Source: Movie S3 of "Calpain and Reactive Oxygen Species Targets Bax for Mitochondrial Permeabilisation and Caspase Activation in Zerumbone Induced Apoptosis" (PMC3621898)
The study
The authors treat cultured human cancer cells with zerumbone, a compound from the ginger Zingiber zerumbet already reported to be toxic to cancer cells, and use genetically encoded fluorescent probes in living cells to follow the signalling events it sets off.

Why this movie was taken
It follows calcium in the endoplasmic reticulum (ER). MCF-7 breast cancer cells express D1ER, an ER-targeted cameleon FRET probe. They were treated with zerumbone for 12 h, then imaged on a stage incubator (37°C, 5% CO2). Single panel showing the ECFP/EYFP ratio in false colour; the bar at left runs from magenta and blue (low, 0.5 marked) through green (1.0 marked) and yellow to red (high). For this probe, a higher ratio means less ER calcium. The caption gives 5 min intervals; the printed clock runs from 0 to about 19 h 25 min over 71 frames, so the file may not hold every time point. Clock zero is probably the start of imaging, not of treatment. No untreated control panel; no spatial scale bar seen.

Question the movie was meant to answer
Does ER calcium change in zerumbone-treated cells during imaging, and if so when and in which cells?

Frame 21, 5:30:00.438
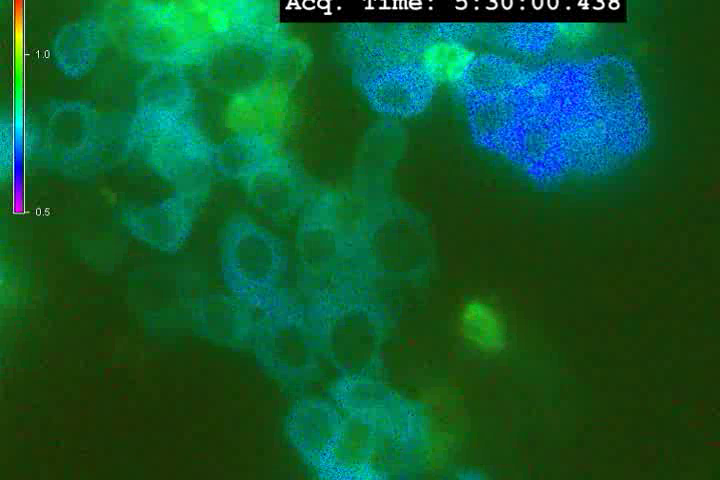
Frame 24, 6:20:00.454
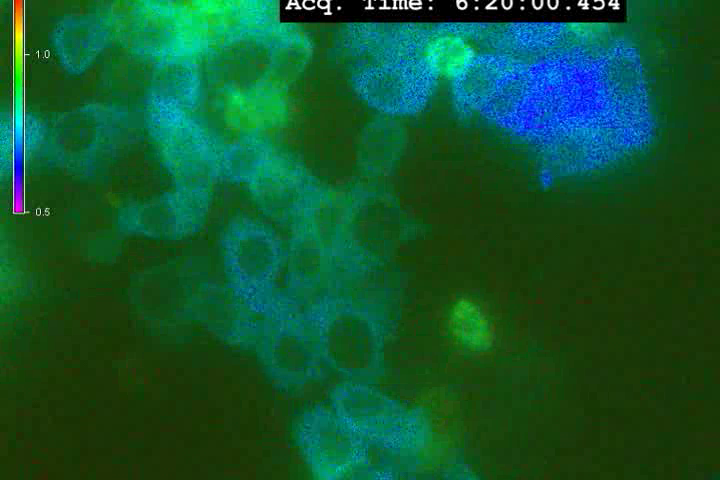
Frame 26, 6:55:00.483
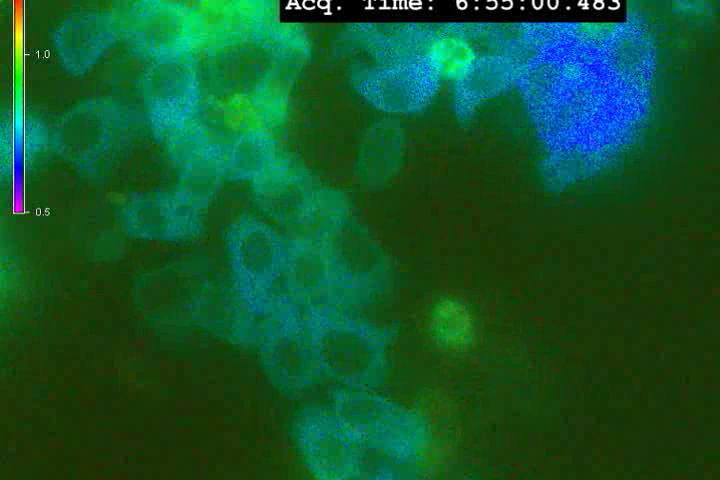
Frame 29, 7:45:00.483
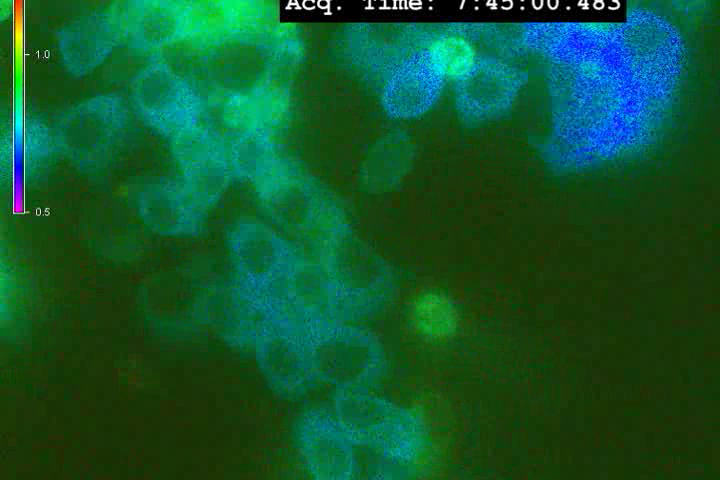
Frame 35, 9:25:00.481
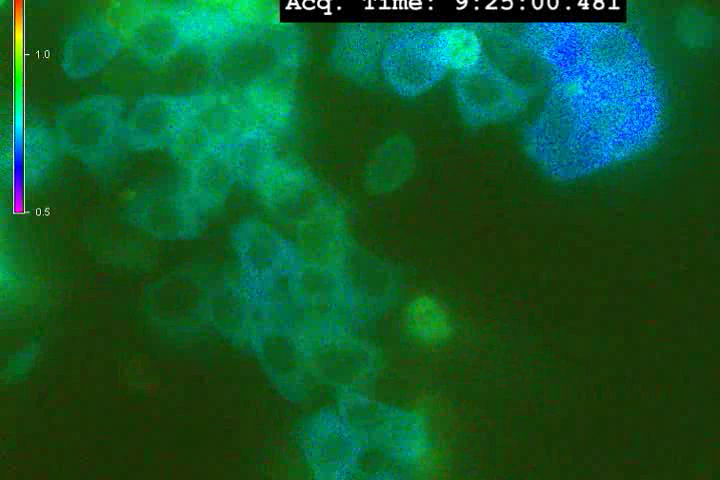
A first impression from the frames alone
A persistent round inclusion raises its own ratio hours before the cluster does and lies near where the high-ratio area later appears. Seen: a small pale spot is already inside the cluster at about 5:00 to 5:30, much earlier than the notes mention it (10:15). It can be followed in most later frames, contrasts more strongly by about 8:50 to 10:15 (near 0.78 against about 0.73 around it), and at 11:40 to 12:10 the cluster's highest-ratio area includes its position. Established: EYFP is quenched by acid, so D1ER in an acidifying compartment would read high without any calcium change. Inference: it could be an engulfed cell fragment, an ER-containing autophagic or lysosomal body, or a swollen ER vacuole. If it is ER-derived, it might be an early local sign of ER stress in the cell that later fails. The spatial coincidence rests on one cluster.

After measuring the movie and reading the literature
One small high-ratio speck in dying cells
One small round speck with a higher calcium-probe ratio than its surroundings travels for about seven hours with one group of drug-treated breast cancer cells; the group's later jump in ratio does not start at the speck, and what the speck is cannot be told from this movie.

The tests that would name this object cannot be run here: the movie gives no separate ECFP and EYFP, no lysosome marker and no depth. What follows rests on one body in one cluster.

The observation stands. A round spot about 12 px wide, with a ratio higher than the cytoplasm around it, can be followed in frames 19-45, about seven hours. Its excess grows from about 0.036 to 0.068, while the ring around it also drifts up, so about half of its absolute rise is shared. Because a peak follower favours high spots, I followed other seeds in the same cluster in the same way: over frames 20-40 none of 10 other end points matched it, and over frames 33-40 one of 21 did, not one that stayed inside the cluster. The spot moves with its neighbours (r=0.93-0.94), so it is attached to or inside the cells.

Dim pixels in this field run high, and the spot is dimmer than its ring in most frames before 41. Yet it exceeds pixels of equal brightness in 27 of 27 frames, and from frame 41 it is no longer dim. A plain hole is disfavoured but not excluded, given display saturation and compression.

The link to the cluster's later jump is weak. Zone medians rise by 0.057-0.069 from frame 40 to 43, only slightly more near the spot. In the first step, 40-41, its surroundings are ordinary: 37% of random sites do as well or better. In the next step, 41-42, they rise more than any random site, and over 40-43 21% of sites match them. The half of the cluster containing the spot ends higher. So the jump does not start there, but with one cluster and unregistered pixels an association can be neither shown nor excluded.

The likeliest identity is a fragment of a dying cell, adhering or engulfed, since rounded high-ratio bodies lie alongside; no uptake is seen. An acidic ER-derived body is next: an ER-lumen cyan/yellow reporter gives such puncta in lysosomes (PMC10136497), and acidifying apoptotic cargo raises a tandem-probe ratio (PMC11024195). A calcium-poor ER patch is less likely, since a continuous lumen should even out.

Fig 5E, the paper's only figure of this experiment, shows 0:10 and 18:10, and the passages read do not mention the spot. The other two movies lack an ER probe. The object is real, single and of unknown nature.

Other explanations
(1) ER-derived acidic body (ER-phagy or autolysosome), about 22%. For: slow rise; an ER-lumen cyan/yellow reporter gives cyan-positive, yellow-negative puncta with LAMP1 (PMC10136497). Against: single, large for an autolysosome, no marker. 
(2) Gap, vacuole or thin spot letting the higher background ratio through, about 18%. For: dimmer than its ring in most of frames 19-40, it lies near a cell boundary, and dim pixels run high (r about -0.85). Against: equal-brightness excess in 27 of 27 frames and no dimness from frame 41. 
(3) Truly calcium-poor ER patch or swollen cisterna, about 10%. For: D1ER would read high; the surrounding area rises most in step 41-42. Against: a continuous lumen should even out over hours (established knowledge); the first step 40-41 does not favour the body. 
(4) Noise, compression or channel shift, about 5%. Against: persistence, co-movement and the peak-following null.

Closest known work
Nearest, PMC10136497 (opened): ER-lumen ss-SRAI-KDEL gives cyan-positive, yellow-negative puncta that overlap LAMP1 in starved cells. Same: a cyan/yellow ER probe reading high in a small body. Differs: an acid-resistant cyan protein, pancreatic cancer cells, lysosome-marked. Left as new: one such-looking body seen with D1ER in a zerumbone-treated MCF-7 cluster, identity unknown. 
PMC11024195 (opened): tandem probe ratio rises as engulfed apoptotic cargo acidifies; mCherry-eGFP, professional phagocytes. 
PMC3485219 (opened): apoptotic-type cargo matures in a non-professional phagocyte; smooth muscle cells, red cells. 
PMC12524069 (opened): MCF7 is entosis-competent, under matrix-deprived conditions. 
PMC3409234 (opened): engulfment in another breast cancer line. 
PMC5038697 (opened): D1ER calibration problems; no such body in the passages read. 
PMC7460339 (abstract only): compact ER inclusions of alpha-synuclein.

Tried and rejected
Jump starting at the body: not supported, first step unremarkable (37% of sites equal or exceed it), though the second step is highest near the body. My earlier statement that the rise was equal everywhere was too strong and is withdrawn. Simple hole: disfavoured. Random noise: rejected by the peak-following null, small sets; the earlier random-site null was not fair to a peak follower. First field census invalid because it missed the known body; the second found it, with 5 of 569 tracks lasting 15 or more frames, but cannot separate bodies from nuclei or gaps, so no frequency is claimed. Other movies have no ER probe.

